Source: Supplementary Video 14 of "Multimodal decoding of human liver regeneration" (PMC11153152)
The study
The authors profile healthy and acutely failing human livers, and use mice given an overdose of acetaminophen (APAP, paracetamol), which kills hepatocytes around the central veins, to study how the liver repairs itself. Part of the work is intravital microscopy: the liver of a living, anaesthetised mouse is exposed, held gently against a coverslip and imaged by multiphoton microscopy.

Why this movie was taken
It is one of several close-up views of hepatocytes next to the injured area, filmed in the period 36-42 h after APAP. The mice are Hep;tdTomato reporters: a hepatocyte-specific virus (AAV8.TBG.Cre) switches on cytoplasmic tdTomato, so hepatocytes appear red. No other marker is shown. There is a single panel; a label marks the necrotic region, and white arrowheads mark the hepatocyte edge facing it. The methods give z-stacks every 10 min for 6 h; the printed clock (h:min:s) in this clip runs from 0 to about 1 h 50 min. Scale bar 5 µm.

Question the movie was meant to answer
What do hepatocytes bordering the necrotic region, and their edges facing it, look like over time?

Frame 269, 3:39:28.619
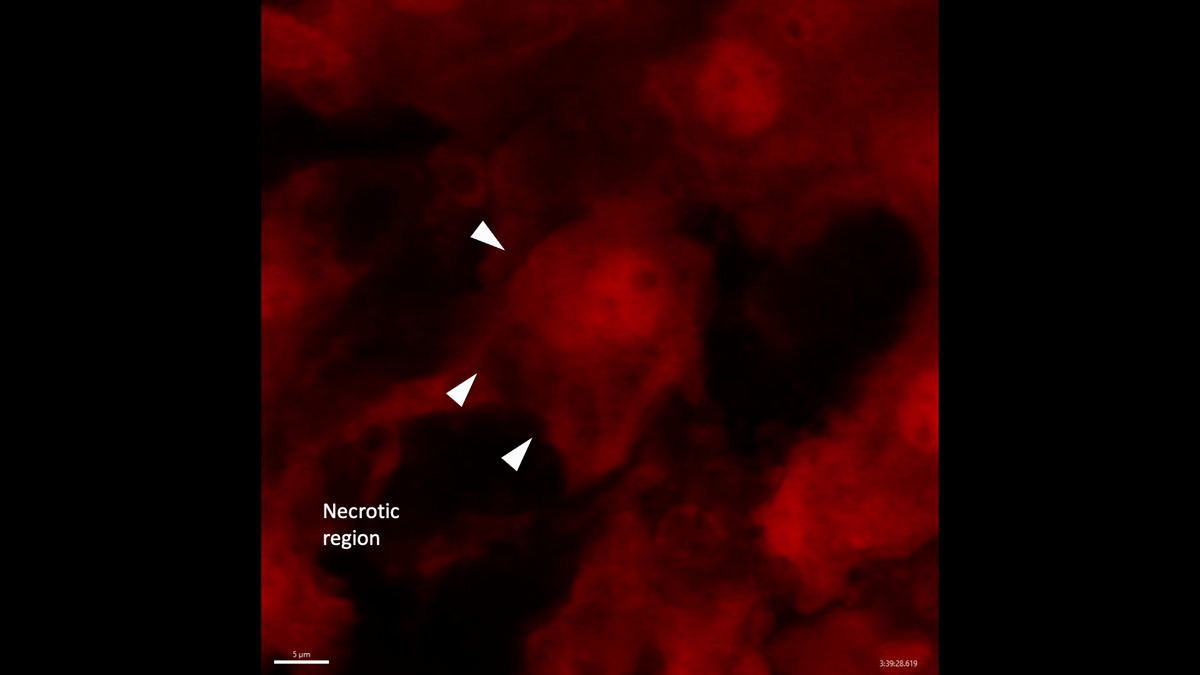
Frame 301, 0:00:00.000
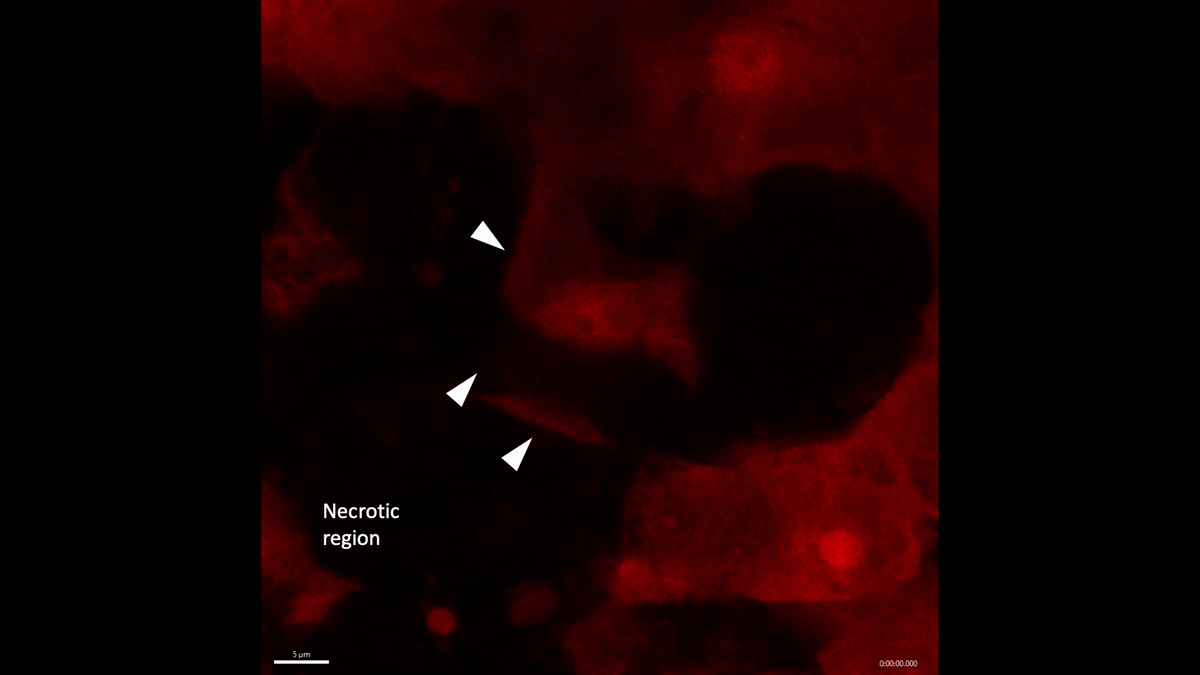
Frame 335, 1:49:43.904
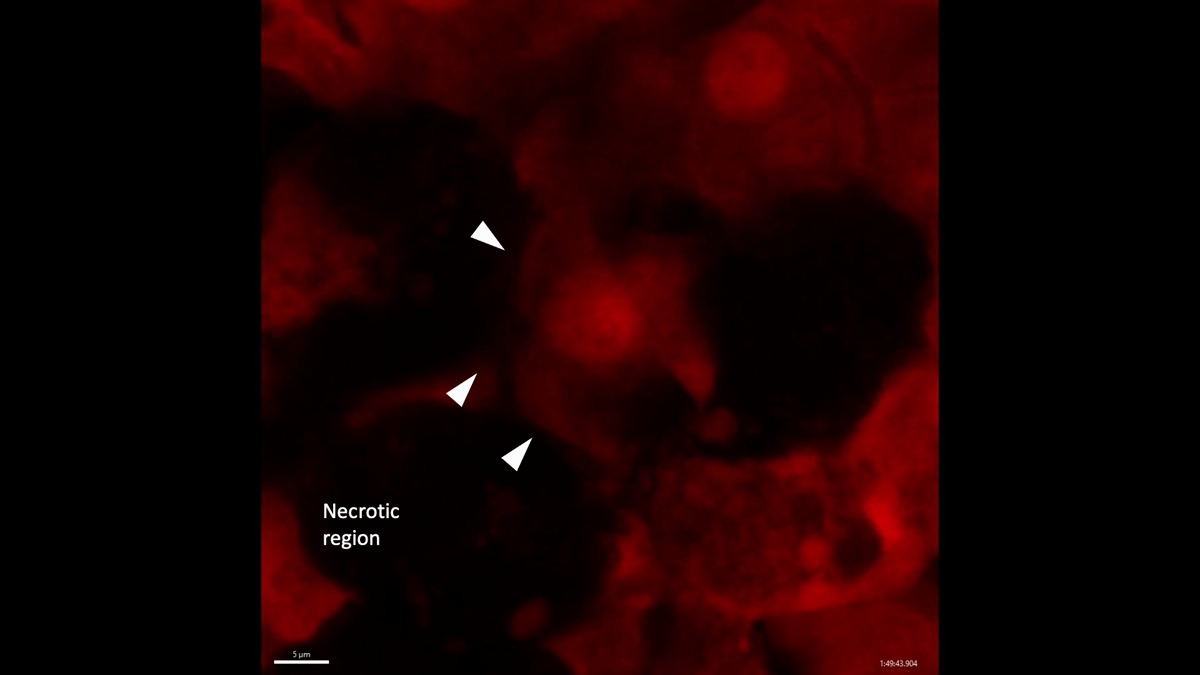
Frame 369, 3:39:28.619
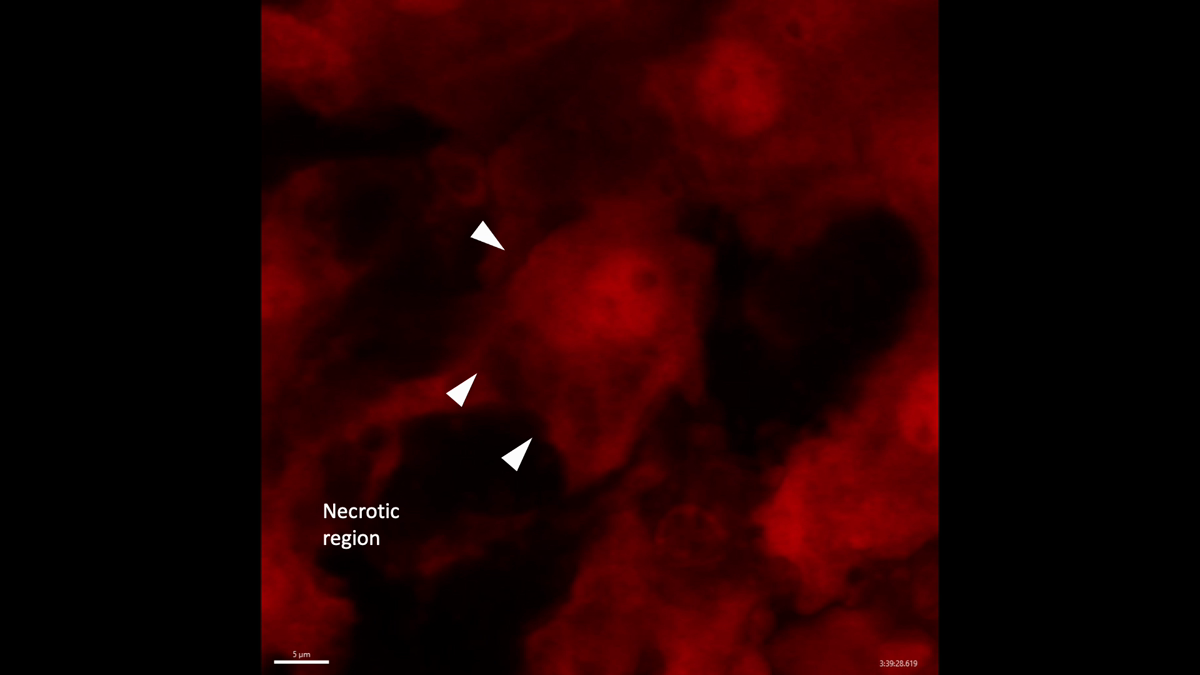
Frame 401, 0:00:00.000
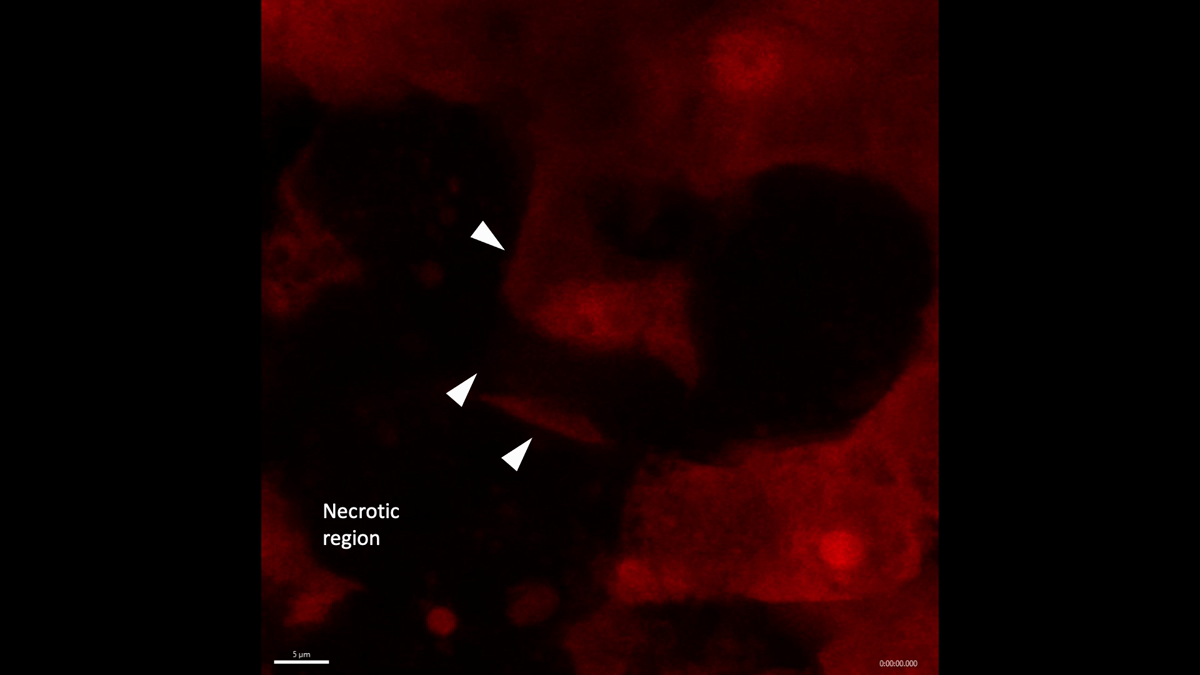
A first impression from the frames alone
Two hollow-tipped arms flank a rounded neighbouring compartment like a pincer. Seen: a round void 4-5 µm wide with a bright cap at 1:50 is followed at 2:10 by two arms of the bright hepatocyte that contain dark cores and flank a smooth rounded compartment about 14 µm across. The lower arm ends in a ring at 2:30, and a solid front replaces both arms by 2:50. Inference: the arms could be a phagocytic cup or paired protrusions closing on a failing cell, large macropinosomes, or blebs containing vacuoles. The arms are sharp at both 2:10 and 2:30, despite blur between, which argues for a structure lasting at least 20 min.

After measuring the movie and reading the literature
Liver cell advances as a neighbour shrinks
At one spot in one injured mouse liver, a liver cell that looks as if it is dying rounds up and shrinks over about three hours while the cell beside it spreads into the space, and for about half an hour two bright horns with small dark holes lie against the shrinking cell.

What cannot be tested comes first. This is one junction in one animal, in a single supplied view with one hepatocyte label. Death, ownership of the horns and engulfment out of plane are untested.

The pincer exists as a shape. The file is one 33-point series looped 18 times. A dark space 4-5 µm wide is present from 1:09, and two bright horns are visible in four stacks, 1:59 to 2:29, with hollow cores 1.7-2.7 µm wide. The embrace is shallow: the tips lead the notch by 3.5-4.6 µm against a compartment 13-14 µm long.

I read the mottled neighbour as a failing hepatocyte. It carries a compact bright body in 11 of 11 stacks up to 1:39, rounds up and later leaves a small ringed remnant. The bright cell gains ground, with 18 of 21 measurements agreeing and a median of 4.2 µm/h; but 3 of 21 reverse and single steps often retreat. The fate of the compact body could not be measured.

Whose horns are they? Both join the bright cell clearly in two of four stacks. At 1:39 both are separate patches at the failing cell's corners, at 1:49 the upper one still is, and at 2:19 the lower one is. They may be protrusions of the neighbour or leftovers of the dying cell.

Engulfment was not seen. The horns never close in any of 33 stacks, and from 3:39 a dark gap separates remnant and front in 51 of 66 measurements. The gap is mostly absent at 4:49-4:59, so contact does occur. Small-scale uptake remains possible.

Focus is only partly controlled: a neighbouring nucleus is stable from 1:49 to 2:49 but not earlier.

None of four independent movies shows the pincer by eye. Video 7 is the same field.

The paper reports necrosis and migration, and its legends, Figs 3 and 4 and Extended Data Figs 8 and 9 do not describe this contact. A referee raised phagocytosis of hepatocytes; the reply tested macrophages. Hepatocyte uptake of dead cells is already known from fixed tissue and culture. What is left is one suggestive live view of a familiar kind of event, which a z-stack with membrane, death and leukocyte labels would settle.

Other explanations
1. Whole-cell phagocytic cup, 0.08. For: concave front with paired tips. Against: never seen to close (0 of 33 stacks); gap between remnant and front in 51 of 66 later measurements. Not excluded: out-of-plane engulfment; the gap is mostly absent at 4:49-4:59.
2. Small-scale uptake or macropinocytosis at the contact, 0.15, may coexist. For: ringed 1.7-2.7 µm hollows. Against: no uptake track, no tracer; lipid droplets or gaps look the same.
3. Horns are cortex, blebs or leftovers of the dying cell, 0.35 as to ownership. For: both separate from the bright cell at 1:39, upper still at 1:49 and mostly at 1:59. Against: both joined at 2:09 and 2:29; lower joined at 1:49.
4. Unlabelled leukocyte in the void, 0.1. For: neutrophils burrow into apoptotic hepatocytes (PMC10511239). Against: that takes 4-7 min, this void persists at least 40 min. No label, so untested.
5. Change of focus or cells sliding through the plane, 0.15. For: unstable nucleus size before 1:30 and a brightening field. Against: stable nucleus 1:49-2:49; Imaris xyz drift correction is described.
6. Codec or loop artefact: rejected; structures differ across distinct stacks and repeat exactly between loops.

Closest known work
Nearest opened: PMC5790054 (passages), review with histology: hepatocytes engulf apoptotic and necrotic cells, including a paracetamol-injury section. Same: hepatocytes beside dying cells in injured liver. Differs: fixed tissue and culture, completed uptake. Left as new: only a single time-resolved view of one hepatocyte closing on a shrinking neighbour, with completed uptake not seen.
PMC7247839 (opened, passages): review of liver cell-in-cell structures; ruffles, blebs and lamellipodia in live T-cell capture.
PMC10511239 (opened, passages): intravital neutrophil clearance of apoptotic hepatocytes, in minutes; different eater and speed.
PMC13522565 (abstract only): zebrafish epithelium engulfing apoptotic cells in vivo. PMC6695441 (abstract only): phagocytosis by many normal tissue cells.
PMC11153152 (source, opened): necrosis and migration reported separately.

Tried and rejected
Loops as replicates: rejected. My earlier statements that the horns are continuous with the bright cell from 1:59 and both separate at 1:39-1:49 were too simple; corrected by connectivity. The earlier single front speed of 4.4 µm/h is replaced by 21 measurements, 3 of which reverse sign. A permanent gap between remnant and front: narrowed, since it is mostly absent at 4:49-4:59. Void tracker before 1:09, body tracker after 1:39-1:49 and Hough ring sizes jumped between objects, not used. Phase correlation returned near-zero shifts, probably because of fixed overlays, and is not used as a drift test.

